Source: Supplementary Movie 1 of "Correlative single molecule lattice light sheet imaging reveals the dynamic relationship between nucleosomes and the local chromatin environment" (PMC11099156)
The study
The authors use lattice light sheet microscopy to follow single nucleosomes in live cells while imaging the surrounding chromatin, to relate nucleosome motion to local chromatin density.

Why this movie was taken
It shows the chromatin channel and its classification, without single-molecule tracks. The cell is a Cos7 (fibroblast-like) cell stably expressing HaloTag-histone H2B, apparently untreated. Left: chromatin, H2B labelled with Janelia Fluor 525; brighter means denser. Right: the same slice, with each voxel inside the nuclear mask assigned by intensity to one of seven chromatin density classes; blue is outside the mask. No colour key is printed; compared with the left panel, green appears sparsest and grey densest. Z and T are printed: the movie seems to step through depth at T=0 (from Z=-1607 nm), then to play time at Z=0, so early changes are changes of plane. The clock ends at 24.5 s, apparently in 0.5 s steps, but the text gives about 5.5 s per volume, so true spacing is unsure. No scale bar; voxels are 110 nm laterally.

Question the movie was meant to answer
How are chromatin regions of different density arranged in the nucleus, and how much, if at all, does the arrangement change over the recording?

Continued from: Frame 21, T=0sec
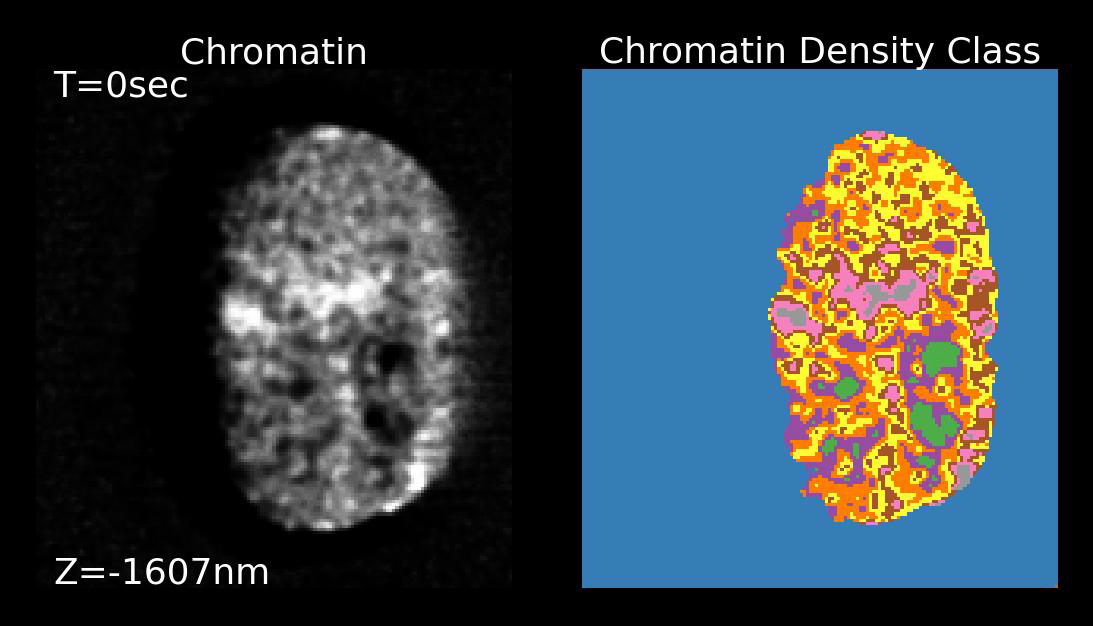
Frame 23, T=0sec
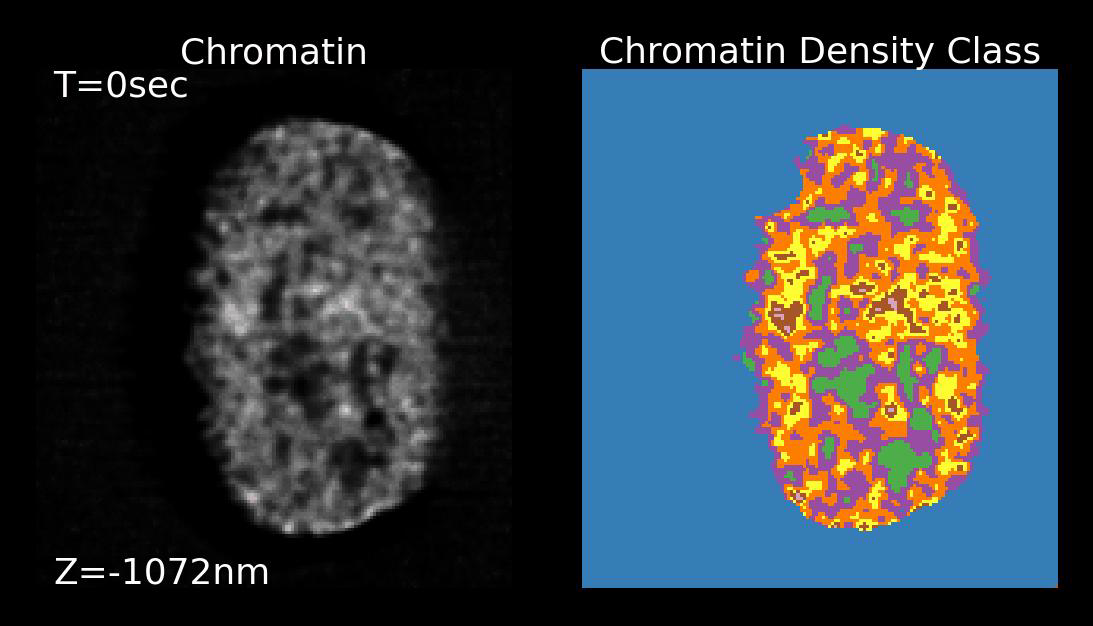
The chromatin has had no time to rearrange: the clock still reads zero while the scan retraces 535 nm inward, so the return of the bent strand and the notch in the class map says nothing about stability.

The retrace does show how dense and sparse chromatin interlock near this surface. The lower-edge patch falls from the densest class to intermediate ones by -1072 nm, so it is probably a shallow domain, as lamina-associated heterochromatin would be, although the whole end plane is brighter and exaggerates the drop. The mid-nuclear band shrinks to fragments, and an H2B-poor slit opens between it and the flank patch, perhaps interchromatin space separating two domains.

The upper pocket narrows around a small chromatin focus, becoming a slit on one side and a remnant on the other. The lower pocket's small round core holds its position while a broader cavity opens beside it. Inward of the plane where both pockets stay open, the space therefore looks branched, which weakens a closed-nucleolus reading here.

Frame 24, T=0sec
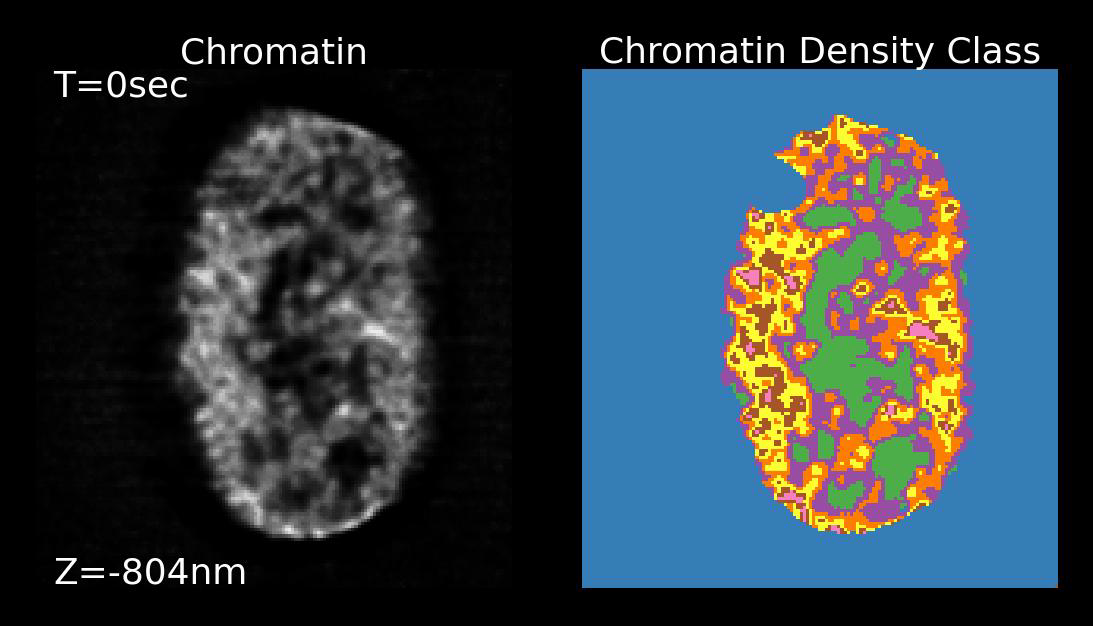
The chromatin is still frozen at one instant. The scan moves 268 nm deeper, back to a plane already shown, and the sparse interior separates sharply from denser flanks. H2B-poor slits and pockets that were divided by intermediate chromatin now join into one branching cavity, with small chromatin islands inside it. Its elongated arm borders the thick flank, like interchromatin space between peripheral chromatin and the interior.

The bent strand tightens into a short, dense rod pointing inward from the opposite flank, as expected if the plane enters the core of the irregular heterochromatin domain described earlier. The compact interior focus stays nearly in place while both flanks shift the same way, again fitting tilt rather than motion.

The large lower pocket becomes rounder and better bounded, with only a small gap left beside the focus. A nucleolus with irregular space above it is therefore still plausible, so my last note weighed too heavily against one.

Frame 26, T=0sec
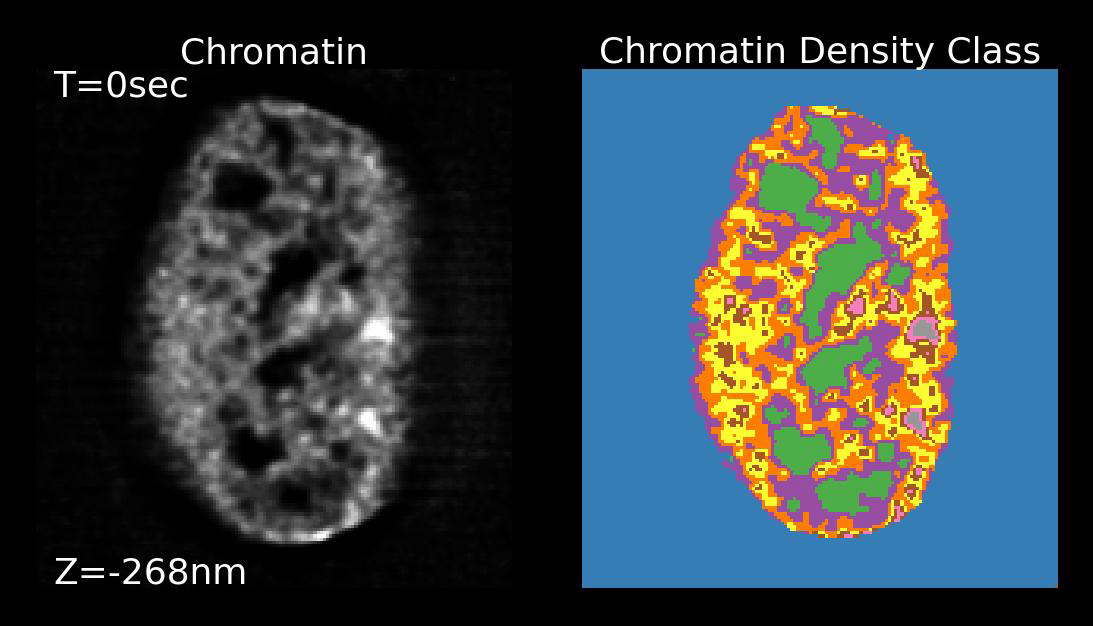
The chromatin still has had no time to move: the scan retraces 536 nm deeper into planes already shown, where dense domains become blockier and the interior cavity is partitioned. The inward-pointing rod thickens within 268 nm into a blocky focus in the densest class and stays there at -268 nm, in line with one heterochromatin body. The lower flank focus reaches that class only at -268 nm, so it is a separate, shallower domain. A diagonal bridge of dense and intermediate chromatin splits the central cavity, while the thick flank loosens.

The rounded lower pocket narrows at -536 nm and shrinks to a small hole, as a different pocket opens toward the opposite flank. A small nucleolus could close this way, but the pocket I favoured at -804 nm should not be merged with this neighbour. Near the upper pole, a sharply bordered pocket opens directly beneath the masking notch, suggesting the mask failed where chromatin thins over probable nucleolar space.

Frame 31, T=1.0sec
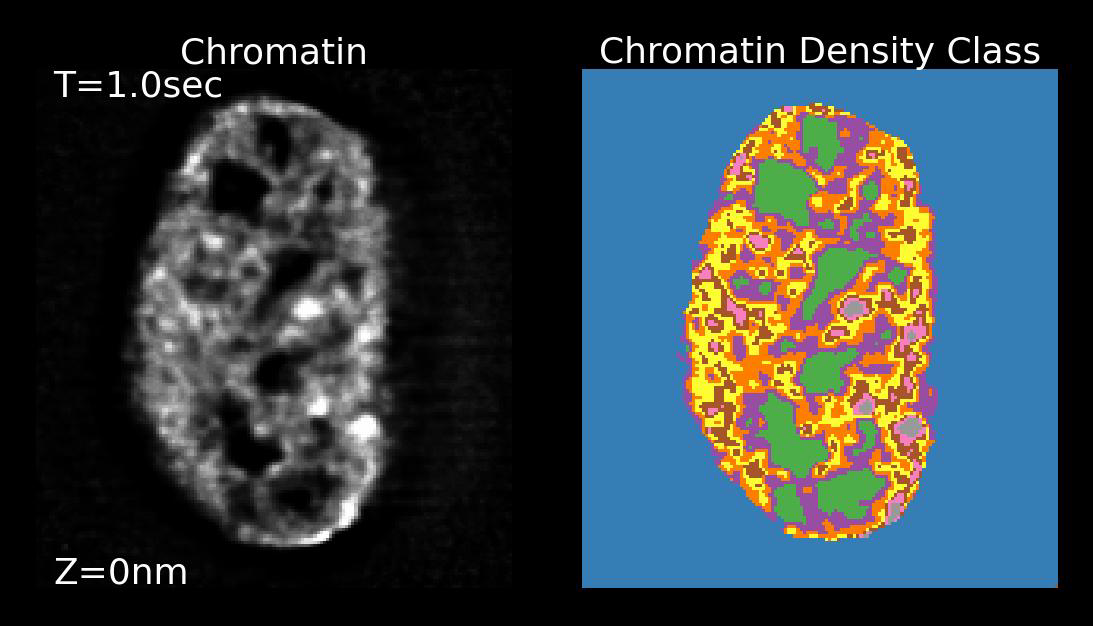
The chromatin can now be compared with itself over time at Z=0, and its main domains hold their places. Between T=0 and T=1.0 the interior heterochromatin focus and the small focus below it stay dense and move by less than a voxel, while the dense lower flank focus moves by about two, and the large upper H2B-poor pocket keeps its outline. Tethering and polymer linkage would confine domains like this.

The upper flank focus does fade over both steps, as the adjoining nuclear edge draws inward by up to about four voxels. The central lower pocket also loses its arm, while the large pocket below it widens. The earlier scan showed similar changes when the plane moved toward positive Z, so a slight axial shift or tilt of the nucleus is more likely than local decompaction. Finer intermediate classes reshuffle throughout, mixing fibre motion with axial shift and intensity noise. The study's companion movies spend 0.5 s on each plane, and this volume has eleven planes, so these two steps more likely span about 11 s than 1 s.

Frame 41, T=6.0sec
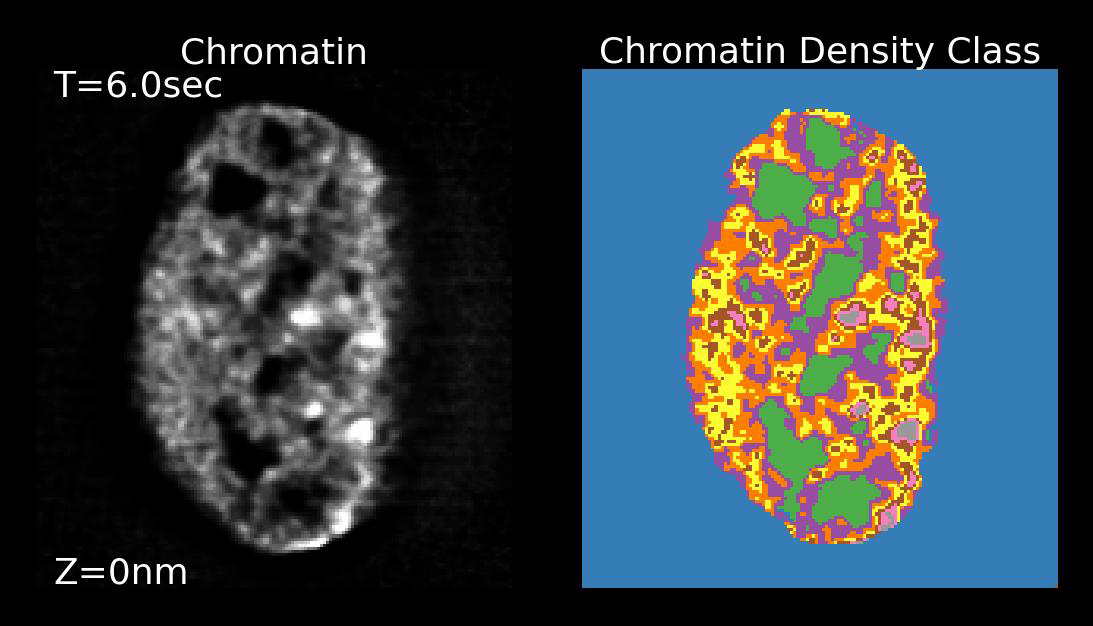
The chromatin keeps its large-scale layout as the nucleus moves slightly as a unit. The upper flank focus, which had faded by T=1.0, flickers back at T=2.5, reaches the densest class again at T=3.5 and stays there, as the edge beside it moves back outward. The dense patch between the envelope and the large upper pocket does the opposite, fading by T=2.5 and only beginning to recover by T=6.0. Such opposite, linked changes favour the plane swinging through fixed domains over decompaction and recompaction: at T=4.0 every region best matches planes about 200 to 370 nm toward negative Z, and by T=6.0 all but the flank opposite the foci have come most of the way back. The interior focus holds its density throughout.

The interior focus and lower flank focus move together along the nucleus's long axis by two or three voxels, as expected of nuclear drift with tethered, linked domains inside. At T=5.0 the two densest classes swap labels for one step while the H2B image hardly changes, so that is a classification error, not compaction.

Small ringed holes in the flank opposite the foci blur by T=3.5 and give way to short strands. Local fibre motion could contribute, but so could the axial shift. At 5.5 s per volume, this interval is about 55 s.

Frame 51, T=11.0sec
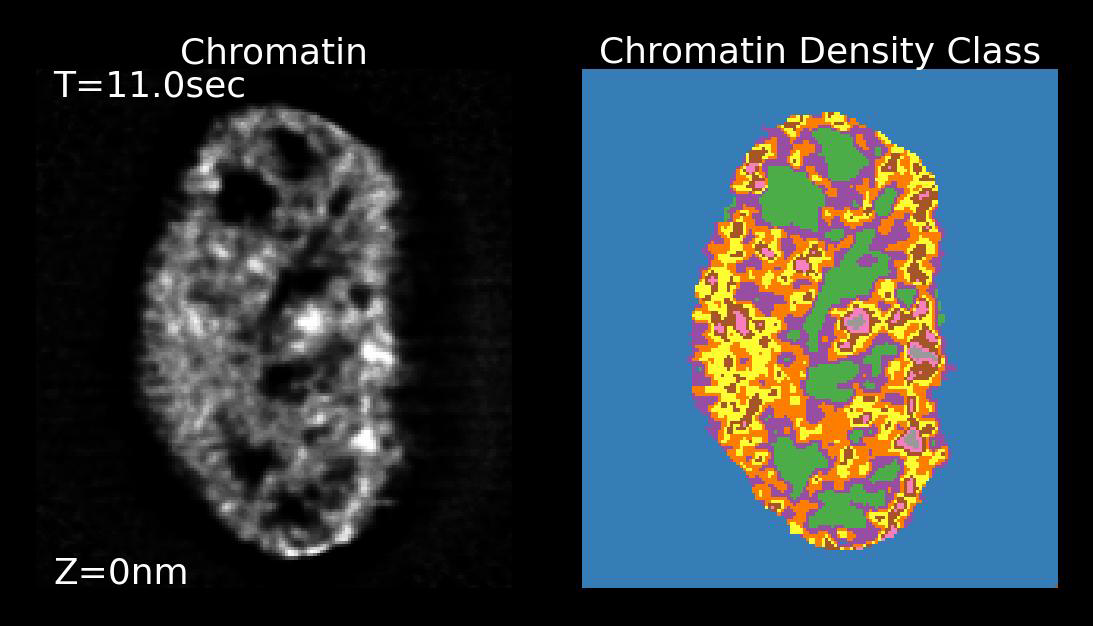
The chromatin keeps its large domains while the nucleus drifts another two voxels or so as a unit, and the local pattern now changes unevenly. The interior heterochromatin focus stays in the densest class, gaining only a looser halo. The small focus below it loses the densest class from about T=7.0 and is dimmer by T=11.0. The dense patch beside the large upper pocket brightens again from about T=8.5. The upper flank focus stretches into an oblique band late on, while the lower one keeps a smaller dense core.

H2B-poor space is reshaped too: the upper central cavity extends into a diagonal slit, the elongated lower pocket loses its upper arm, and the one near the pole is partly divided. This unevenness fits a tilting nucleus better than a uniform shift: the upper third moves back to match planes near Z=0, while the lower third comes to match planes about 300 nm toward negative Z. The small focus, absent at -268 nm in the scan, would leave the plane that way. Some local chromatin motion may be mixed in, but nothing requires heterochromatin to unfold. At 5.5 s per volume, this spans about 55 s.

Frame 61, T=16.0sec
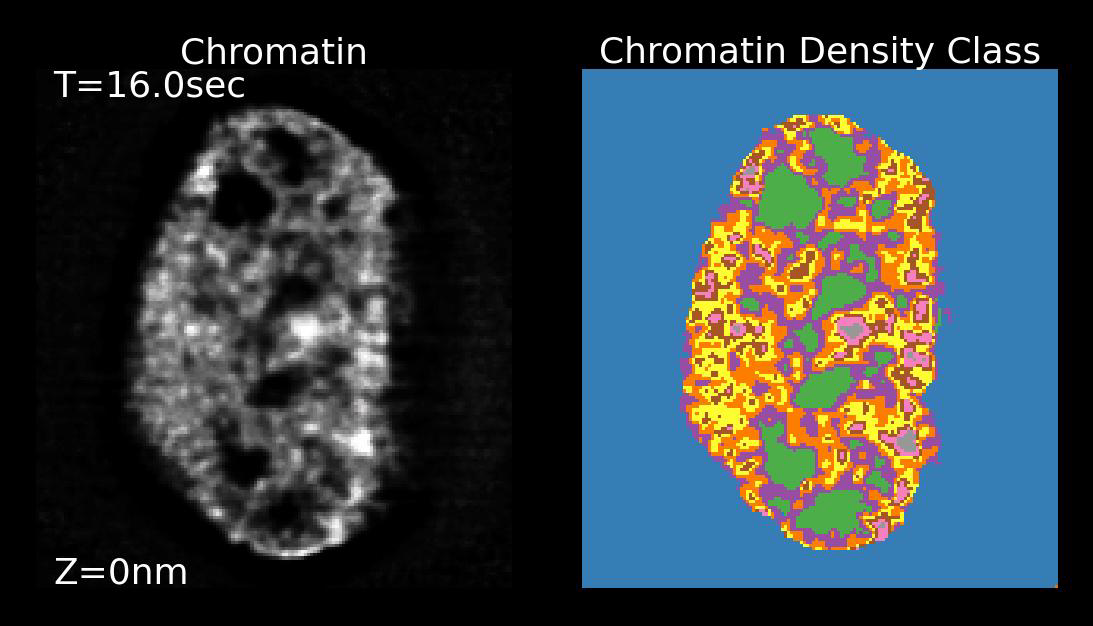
The chromatin holds its layout until T=15.5, then changes across the whole nucleus within the last step, the largest single change of the series so far, which points to a jump of the nucleus relative to the plane rather than many domains remodelling at once. In that jump one flank moves outward by two or three voxels and the other follows the same way by less. The upper flank focus breaks into patches mostly below the densest class, the neighbouring small hole closes, and moderately dense chromatin interrupts the diagonal slit. The fading focus and widening lower pocket repeat the T=1.0 pattern, and every region now matches planes about 100 to 200 nm further toward positive Z. Cytoskeletal forces on the nucleus or stage drift could do this.

The interior and lower flank foci keep dense cores, as thicker heterochromatin bodies would. The small focus brightens only partly around T=12 to 13.5, nearly vanishes by T=15.0 and reappears with the jump, so its loss reflects the plane leaving it, not decompaction. The patch beside the large upper pocket stays bright and reaches the densest class from T=13.0. At 5.5 s per volume, the jump took about 5.5 s.

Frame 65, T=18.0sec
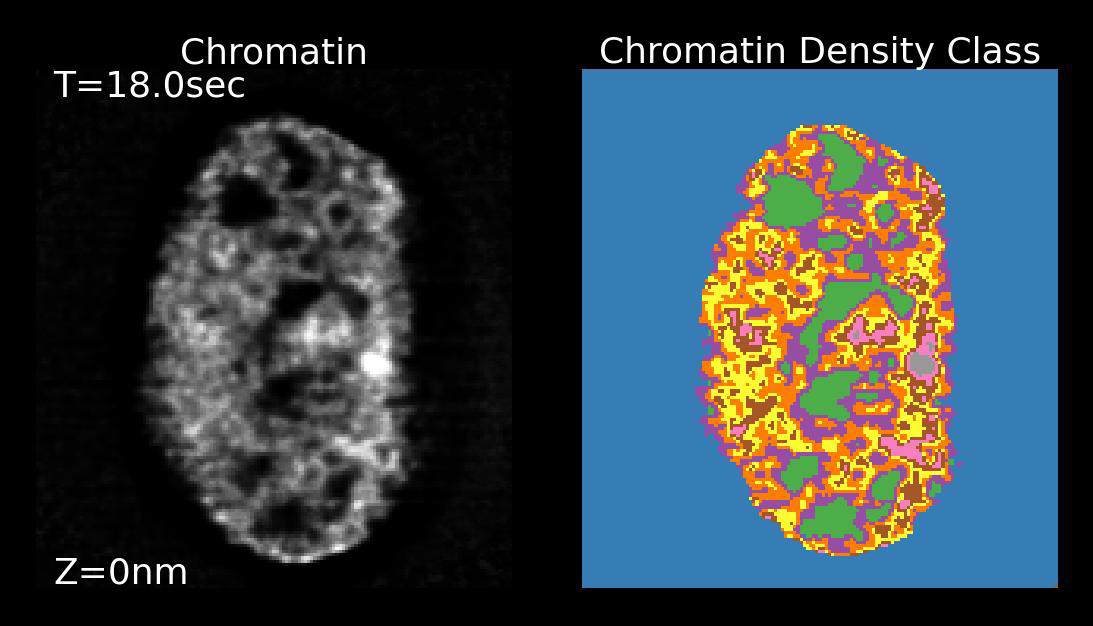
The nucleus appears to swing back through the imaging plane, this time toward negative Z, so different parts of its heterochromatin domains come into view. The upper flank focus regains a densest-class core by T=16.5 and is large and compact by T=18.0, so its loss at T=16.0 was not lasting decompaction. The interior focus gains a side lobe, then breaks into patches mostly below the densest class in the last step, as the lower flank focus loses its core. The patch beside the large upper pocket, still dense at T=17.0, fades by T=18.0. The diagonal slit lengthens around the interior focus, while the large pockets near both poles narrow.

The upper pole now matches the scan near -190 nm, the centre near -260 nm and the lower end near -630 nm, so the nucleus has tilted as well as moved and the excursion is larger than the earlier ones. Both flanks shift the same way by four or five voxels while the interior focus moves about two, as an obliquely cut nucleus would show. Some local chromatin motion may be mixed in. At 5.5 s per volume, this took about 22 s.

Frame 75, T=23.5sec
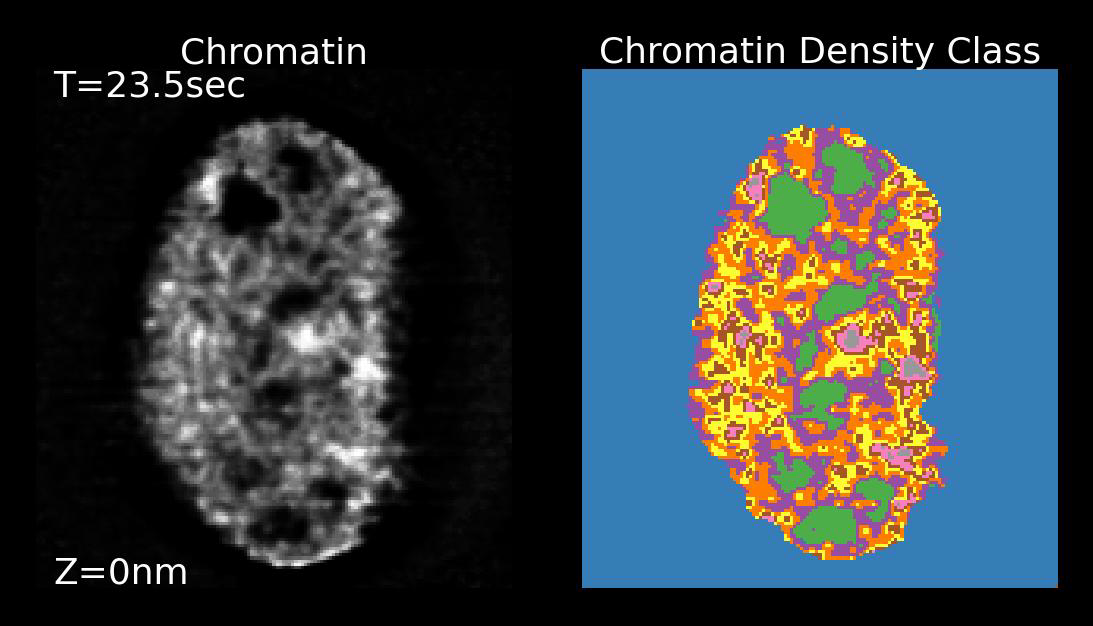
The nucleus first moves further from its baseline plane, until about T=19.0, then swings partly back, and heterochromatin domains come back into view rather than showing lasting remodelling. The interior focus, in patches at T=18.0, regains a densest-class core at T=20.0, fades at T=22.0, then returns and is compact by T=23.5. The diagonal slit re-lengthens at T=22.0 and then shortens. Such linked reversals across the nucleus fit rocking or axial displacement, from cytoskeletal forces or stage drift, better than repeated unfolding and refolding. The return is uneven: by T=23.5 the upper pole is near its baseline depth, but the lower end still matches planes about 550 nm toward negative Z.

The upper flank focus stays in the densest class throughout but ends smaller, as a small H2B-poor hole opens beside it. The compact patch between the envelope and the large upper pocket disappears by T=19.0, returns from about T=19.5 and dims again at T=22.0, following the plane as it did before. Ringed holes nearby lose their outlines; local fibre motion may contribute. Fine striping in the thick flank could be movement during acquisition, or noise sharpened by deconvolution (PMC9360440 notes this risk). At 5.5 s per volume, this spans about a minute.

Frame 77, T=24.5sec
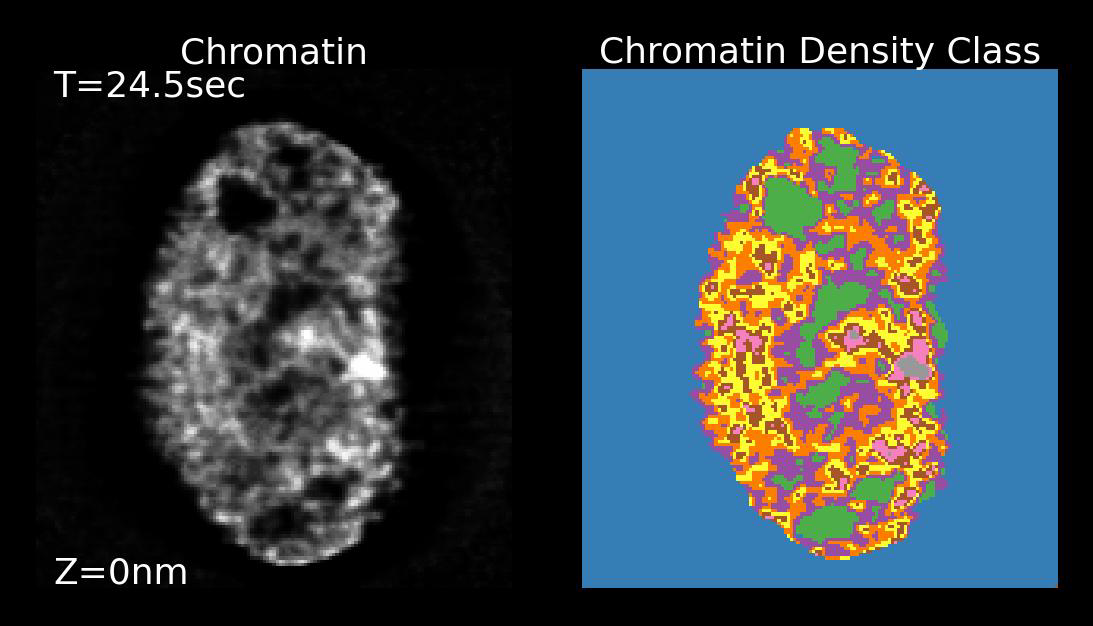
The nucleus swings away from its baseline plane again, probably toward negative Z, so the partial return of my last note was only a passing phase. Over both steps the upper flank focus enlarges in the densest class while the interior focus weakens and the lower flank focus loses its core. The compact patch beside the large upper pocket fades, as expected if it had entered with the plane. The upper central cavity rejoins the elongated space below it, the pocket nearest the upper pole breaks up, and one near the lower pole mostly fills with sparse chromatin. Serrated flanks may mean movement during acquisition or noise sharpened by deconvolution.

Over the recording, the interior, upper and lower flank foci travel together by about 1 to 1.4 µm along the nucleus's long axis yet keep their mutual spacing to within about 0.5 µm, as tethered, linked chromatin should. Density changes in the centre and upper part largely reverse; those at the lower end do not, because it ends about 0.7 µm deeper in the nucleus than it began. Finer intermediate classes do reshuffle, but this single slice can't separate fibre motion from axial movement or noise. The series spans 24.5 s by the clock, or about 4.5 min at 5.5 s per volume.

